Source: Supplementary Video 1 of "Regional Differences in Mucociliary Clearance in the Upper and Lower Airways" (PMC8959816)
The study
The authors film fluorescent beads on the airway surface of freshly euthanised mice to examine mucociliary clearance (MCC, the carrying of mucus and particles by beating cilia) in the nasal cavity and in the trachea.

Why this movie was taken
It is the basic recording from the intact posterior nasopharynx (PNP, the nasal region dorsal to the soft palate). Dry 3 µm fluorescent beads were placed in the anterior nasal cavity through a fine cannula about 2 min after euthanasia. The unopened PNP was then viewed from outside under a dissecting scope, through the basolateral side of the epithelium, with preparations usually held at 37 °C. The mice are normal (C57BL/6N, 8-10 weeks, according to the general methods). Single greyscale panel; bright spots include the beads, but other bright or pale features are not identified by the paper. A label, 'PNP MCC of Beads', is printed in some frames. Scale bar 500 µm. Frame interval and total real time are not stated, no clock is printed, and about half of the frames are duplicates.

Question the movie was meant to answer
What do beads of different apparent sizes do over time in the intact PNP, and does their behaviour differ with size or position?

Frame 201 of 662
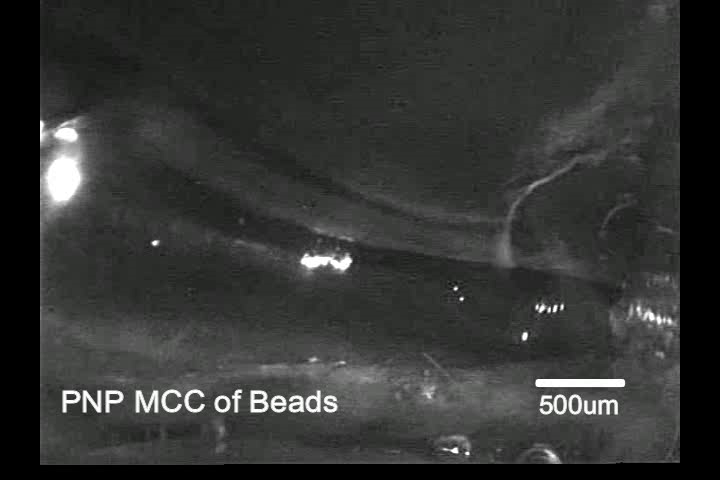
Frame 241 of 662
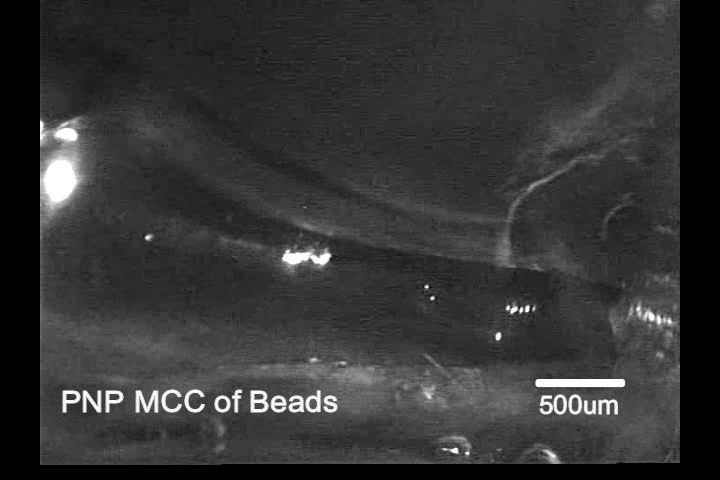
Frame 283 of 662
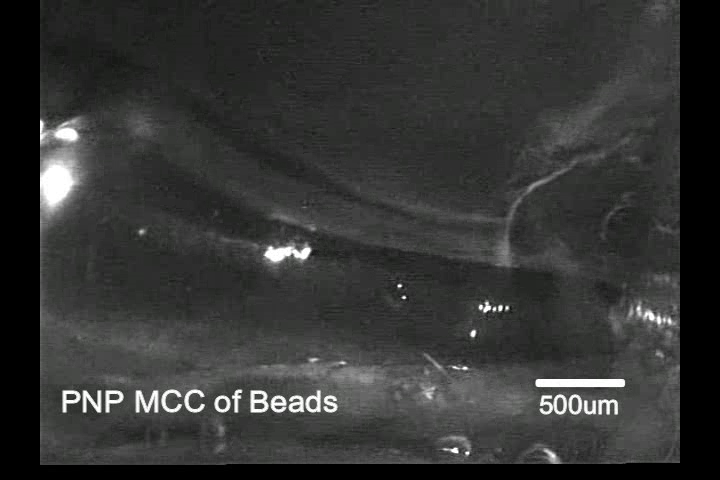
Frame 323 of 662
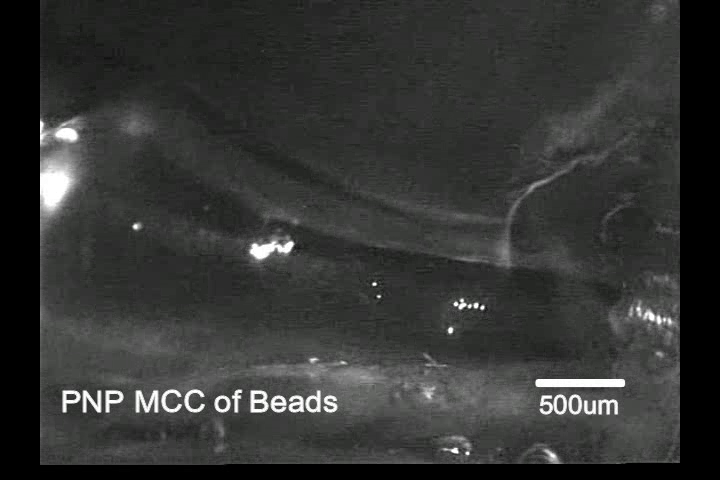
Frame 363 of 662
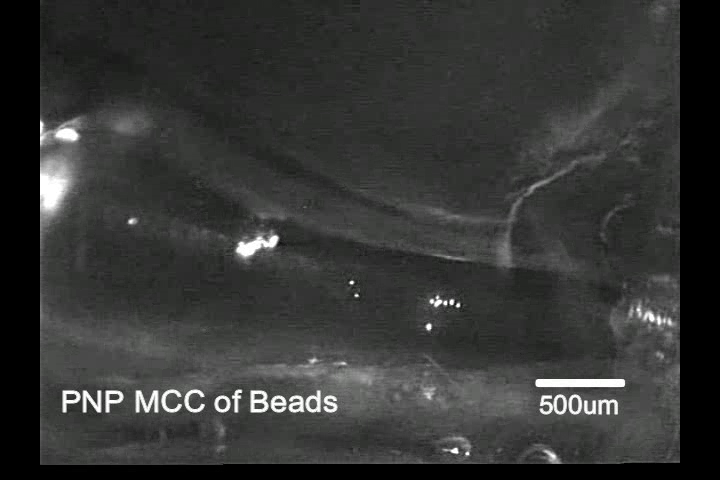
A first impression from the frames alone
The row keeps its length while its speed halves, a built-in test of foreshortening. Seen: the row stays about 150 µm long while its speed falls from nearly 4 to about 2 µm per frame. If a surface curving away caused the slowing, a row lying along the direction of travel should shorten by nearly the same factor. So in this stretch the slowing is probably mostly real. A freely deforming surface with that speed gradient should also have squeezed the row, as it squeezed the gap between the pair and the raft (about 850 to 270 µm, frames 125-661). Inference: the row may be held by a cohesive mucus strand that resists compression, while the gaps between groups close. Spots at its front become less evenly lined up, so it is not fully rigid.

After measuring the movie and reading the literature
Bead row shortens little as mucus slows
In one film of a mouse's nasal passage, one row of bead clumps slows to about half speed yet shortens by only about a tenth from its longest, which rules out viewing angle as the sole cause of the slowing but does not prove that the row is held together.

Fluorescent beads ride the mucus of an intact mouse nasopharynx from right to left. One row of about five clumps travels from the entrance to mid-duct. The first reader saw it keep its length while its speed halved, and suggested that the slowing is real and that a mucus strand holds the row.

The test that the second claim most needs did not support it. I asked how much the row should be squeezed by the local flow. The three nearest tracers, leaving the row out, predict a length ratio of 1.02 overall and 0.83 after frame 350; the row gave 0.95 and 0.895. Adding the row's own centre or more distant objects predicts 0.53-0.73 overall. With so few tracers the answer depends on the choice, so special stiffness is unproven.

What is seen: front speed falls from about 0.75 to 0.38 pixels per frame, while length goes 25.1, 27.0, 24.2 pixels with 0.23-pixel scatter. The row is not strictly constant; it grows about 8% and then shortens about 10%.

The foreshortening claim survives in a narrower form. Tilt or a lens scales length and speed alike, so their ratio should stay fixed. In this one row it nearly doubles. Foreshortening alone is excluded in this stretch. Slowing of everything with time is also not the main cause: a late bead was faster at the entrance than the row had been.

The squeezing claim is half supported. After frame 351 the row kept 0.89 of its length, while the gap to the pair kept 0.71 and the pair-to-raft gap 0.59. Before that the first gap did not close at all, and the distance to the nearest single bead later grew. In Video 2, 42 bead pairs that slowed similarly kept a median 0.72, but 7 of 42 resisted as much as the row. The large raft's length/speed also rises.

My reading, inferred, is a cohesive raft at about 50%, with patchy strain across the duct close behind at 40%. A strand is about 12%: clumps touching or sticking would do as well. Cause and material are untested.

The source paper already describes rafts and a cohesive blanket; its figures of this preparation show no raft lengths. Rows of beads on mucus threads are known from pig trachea. What is new is one measurement on one row. More rows, dense tracers beside them and a mucolytic would decide.

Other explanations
1. The row's own streamline compresses less than the gaps (patchy or cross-stream strain), with no special stiffness: about 40%. For: row-free local fit; the gap ahead was constant in frames 173-351 while pair-to-raft closed; row-to-single distance grew; the pair near the upper wall spreads from about 10.5 to 19.6 px sideways. Against: fits with more tracers predict 0.53-0.73.

2. Clumps in contact or sticking to each other, no strand: a sub-case of the cohesive raft, about 25 of its 50%. Spots about 6.3 px (35 µm) apart look 5-6 px wide, so they may abut; saturation hides true size.

3. Foreshortening or optics alone: excluded by length/speed; under 3%. A changing optical part may cause the early growth.

4. Global slowing with time or uneven frame timing as the whole cause: about 4%. Speeds at one x differ by up to about 20%, but the late bead is fast and simultaneous gaps differ.

5. Tracking or drift artefact: under 3%; residual 0.23 px, static spot stays within about 1.5 px.

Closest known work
Nearest: PMC8620232 (opened, passages): in pig trachea, coordinated rows of beads reveal barely visible mucus threads. Same: a moving row read as held by mucus. Differs: species, organ, 40 nm beads in buffer, stained threads, and no length-versus-speed test in the passages read.
PMC8959816 (opened, the source): rafts and blanket in this movie; no deformation measured.
PMC6170422 (opened, passages): mouse tracheal rafts, rate independent of raft size.
PMC13345036 (opened, passages): 6 µm particles aggregate into strand-like shapes in pig trachea.
PMC9060506 (not opened, search abstract only): elastic strands recoil in CF pigs.
Left as new: the length/speed measurement on one row, excluding foreshortening as sole cause.

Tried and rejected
Global decline with time as main cause: rejected. The big raft as a second test: its thresholded length falls from about 57 to 40 px with area nearly constant, while length/speed rises from 95 to 228; it is saturated and rotates, so it supports neither stiffness nor softness, but it means that rising length/speed is not peculiar to the row. Phase-correlation drift up to 5.6 px in y at the upper right is not matched by a static spot, so it was not used. Local gradient fits: the four tracer choices predict 0.53-1.02, so the test is inconclusive. Two scripts crashed and were rerun. Video 9 was not tracked.

